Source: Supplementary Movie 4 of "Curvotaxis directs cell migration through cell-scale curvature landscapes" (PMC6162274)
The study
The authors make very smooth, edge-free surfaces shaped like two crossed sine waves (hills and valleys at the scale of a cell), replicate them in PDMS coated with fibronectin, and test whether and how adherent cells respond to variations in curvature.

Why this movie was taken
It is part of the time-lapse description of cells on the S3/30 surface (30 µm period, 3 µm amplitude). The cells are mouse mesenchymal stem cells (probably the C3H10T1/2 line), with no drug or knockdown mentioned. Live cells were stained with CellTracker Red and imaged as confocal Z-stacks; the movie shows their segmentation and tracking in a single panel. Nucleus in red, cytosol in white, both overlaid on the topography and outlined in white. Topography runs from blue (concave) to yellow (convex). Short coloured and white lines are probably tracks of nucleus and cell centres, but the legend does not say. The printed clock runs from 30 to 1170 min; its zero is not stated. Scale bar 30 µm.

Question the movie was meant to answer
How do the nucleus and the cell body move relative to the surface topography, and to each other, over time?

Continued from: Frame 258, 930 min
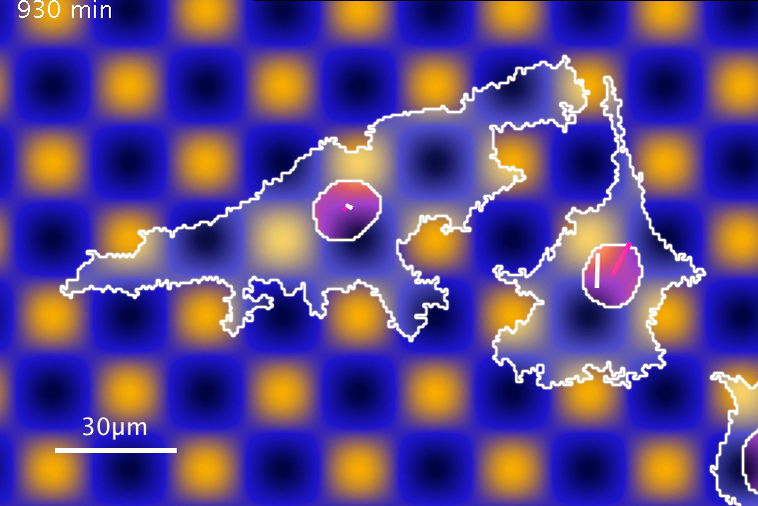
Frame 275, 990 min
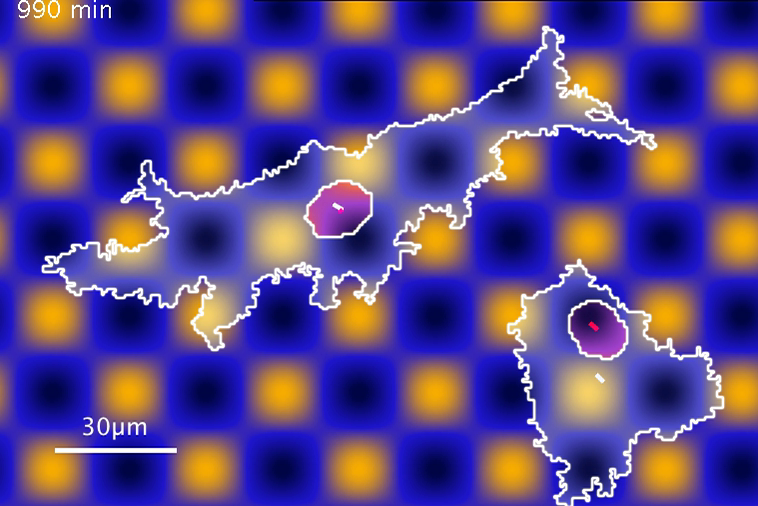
The right-hand cell now separates body from nucleus most clearly: its cytoplasm climbs over a hill while its nucleus stays in the well. The long upper tail collapses by 945 min, just as the nucleus drops about 9 µm from the saddle to near the well's bottom, so rear release probably let front traction and slope act together. The nucleus then creeps only 2-3 µm per 15 min. The cell meanwhile extends around the next hill, covers its crest by 975 min and spreads into wells beyond, so the apparent body centre's lead grows from about 5 to 13 µm. This revives braking by concavity, which I had weakened, although slow transmission of pull would also fit. The nucleus only starts leaving the bottom at 990 min.

The central cell stretches farther at both ends and withdraws its lower-right arms, yet its nucleus shifts only about 2 µm, close to its body centre and still on the slope. This supports balanced traction holding it there.

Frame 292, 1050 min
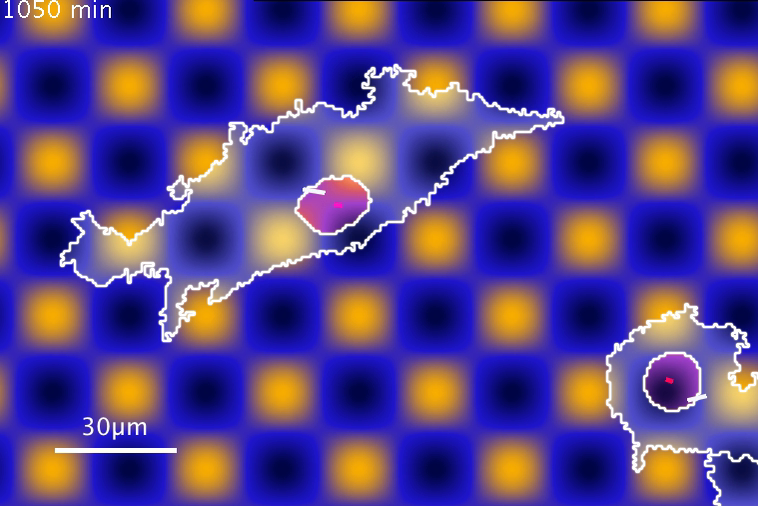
The right-hand cell now carries its nucleus around the hill its cytoplasm had climbed. The nucleus creeps about 5 µm toward the saddle by 1005 min, although its apparent body centre lies straight across the crest. It then covers about 12 µm into the diagonal well by 1020, as the front extends sideways and the lower arm withdraws, and slows to 4 and then 2 µm per 15 min, ending rounded about 3 µm from the bottom. Front traction and partial rear release probably drive the move, while curvature favours the saddle and well. The old well and most of the hill are vacated by 1050. The body centre draws about 8-9 µm ahead again after 1020 while the nucleus slows, as expected if the well holds it back. The original left cell, which a wider recording of the same cells keeps in sight, returns from below and touches it, so contact could add to the slowing.

The central cell thins its right arm into a long filament. Its outline stops about 35 µm short at 1050 min, but the fluorescence of the same cell still shows a faint thread there, so the arm has become too thin to segment rather than retracting. The body centre's shift to about 8 µm toward the opposite end is therefore partly artificial, and the nucleus moves only 2-3 µm that way, so it still appears nearly balanced.

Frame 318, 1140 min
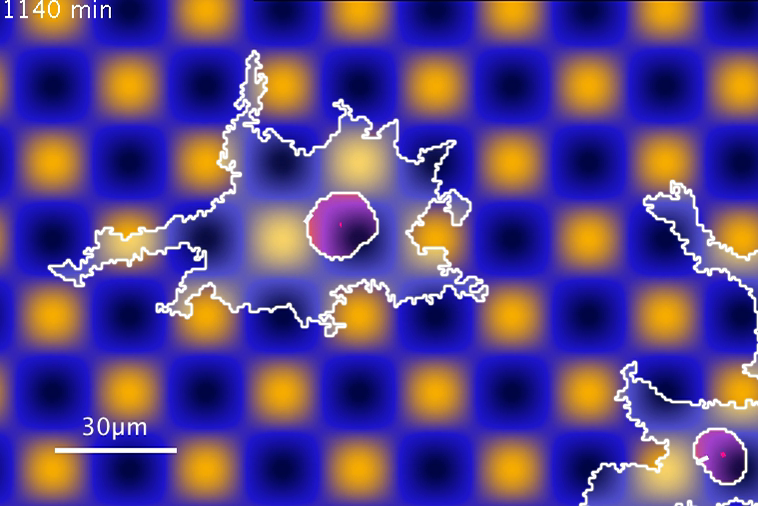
The central cell lets its nucleus sink toward the well, but not toward its apparent body centre. The nucleus drops about 5 µm, mostly by 1095 min, then holds about 6 µm from the bottom and rounds up. The body centre stays on the far side, 8-11 µm away, then drifts after it, so this nucleus is not yielding to a pull toward that end. The cell's lower flank spreads across the well as the nucleus moves, so local traction and concavity both fit. Its right arm is outlined again at 1065 min, then shortens in the segmentation and is lost at 1140, but its faint, beaded fluorescence persists throughout, so it probably stays as a very thin tether.

The right-hand cell pulls its nucleus out of the well with its body centre ahead: about 3-5 µm per 15 min up the slope, then over 10 µm around a hill flank, and out of view. The original left cell, back from below, occupies the vacated space as their margins separate. Its nucleus crosses the next well's bottom and slows from about 5 to 1 µm per 15 min, compatible with braking by concavity.

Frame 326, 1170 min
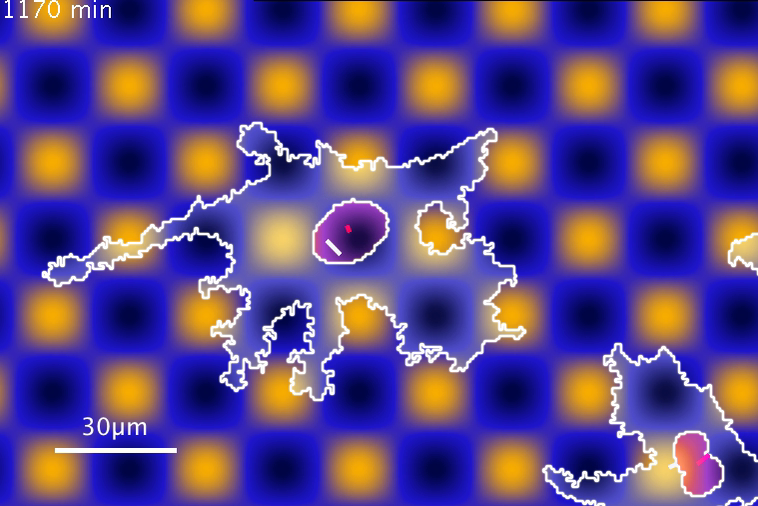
The central cell now brings body and nucleus back together over one well. It fills the lower-right diagonal well by 1155 min while its upper margin pulls back from a hill. This shifts the apparent body centre about 10 µm across the well, cutting its distance from the nucleus from about 8 to 6 µm. The nucleus creeps only about 3 µm, to within 3 µm of the bottom, and becomes oval. New traction on that side and concavity both fit. The cytoplasm appears to skirt hill crests, but thin cytoplasm there may have escaped segmentation, as thin arms of this cell have.

The original left cell, now beside the lower field edge, shows that the braking I suggested was at most a pause: its nucleus climbs a hill flank at 3-4 µm per 15 min behind a body centre 5-8 µm ahead, becoming waisted, probably squeezed by actin cables as its rear retracts.

Across the movie, shifts of the cell body often precede nuclear movement. Nuclear centres lie on the concave side in about nine of ten observations while cytoplasm covers both curvatures about equally, yet traction can carry nuclei over hills, so curvature looks like a bias rather than confinement.

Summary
These mesenchymal stem cells migrate by extending arms, anchoring them to fibronectin and probably pulling the nucleus along through actomyosin and LINC complexes (neither is imaged here). Their cytoplasm spans hills and wells throughout, whereas all three nuclei start over wells at 30 min. Nuclei move in bouts: they creep or wait, then cross a saddle between hills in 15-30 min and often slow in the next well. The right-hand cell does this at 90-105, 270-285 and 1005-1020 min, the left cell at 375-390 min, and the central cell at 855-870 min. Body centres often shift first, but rear release is not always required. Curvature does not confine nuclei. The left cell's nucleus climbs near a crest at 615 min and drops down the far side by 630. The central nucleus stays between hill and well for hours, including 405 min. By 1170 min the central nucleus lies near a well bottom, while the original left cell, back in view after an excursion beyond the field, takes its nucleus up a hill flank.

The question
The movie answers partly. Nuclear centres lie on the concave half of the surface in about nine of ten observations and in the lower half of a well in about half of them, while the segmented cytoplasm covers concave and convex ground about equally. Nuclei usually pass between wells by saddles (105, 285, 390, 1020 min). They move about 2 µm per 15 min on average in the lower half of wells and nearly 4 µm on the upper concave slopes. The body centre commonly leads by about 5-14 µm and the nucleus catches up, most clearly in the right-hand cell at 975-1020 min, where the nucleus skirts a hill that its cytoplasm covers. Exceptions are plain: hill excursions at 615 and 1170 min, and a central nucleus moving away from its body centre at 705 and 1095 min. The observations come repeatedly from only three cells, very thin cytoplasm is missed and there is no flat control, so curvature guidance is supported as a bias but not proven.

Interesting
First, nuclei become dented, waisted or two-lobed near saddles and hill flanks (330, 660, 840, 1170 min), and earlier shapes recover. Actin cables may squeeze them during translocation; in other work, human stem cells on much larger convex spheres show nuclear deformation by cytoskeletal forces [PMC5323878]. I am fairly sure of the deformation, though segmentation may exaggerate it, and unsure of the cause. Test: live actin and lamin imaging, with lamin A/C or LINC disruption.

Second, cell margins often notch or curl around hill crests (900, 1170 min), although cells also cover crests. Adhesion or protrusion may be less stable there, or thin cytoplasm may be missed: the central cell's thin arm is lost from its outline at 1050 and 1140 min while its fluorescence remains. Confidence is low. Test: membrane label with paxillin imaging, scored against curvature.

Third, touching neighbours separate, with nuclei diverging (660-705, 825-840 min), but they also exchange territory (810 min), and the central and right-hand cells, apart at 840 min, touch again at 870. Contact inhibition may be local or modified by topography. Confidence is low. Test: many paired collisions on flat and curved surfaces, with N-cadherin blocked.

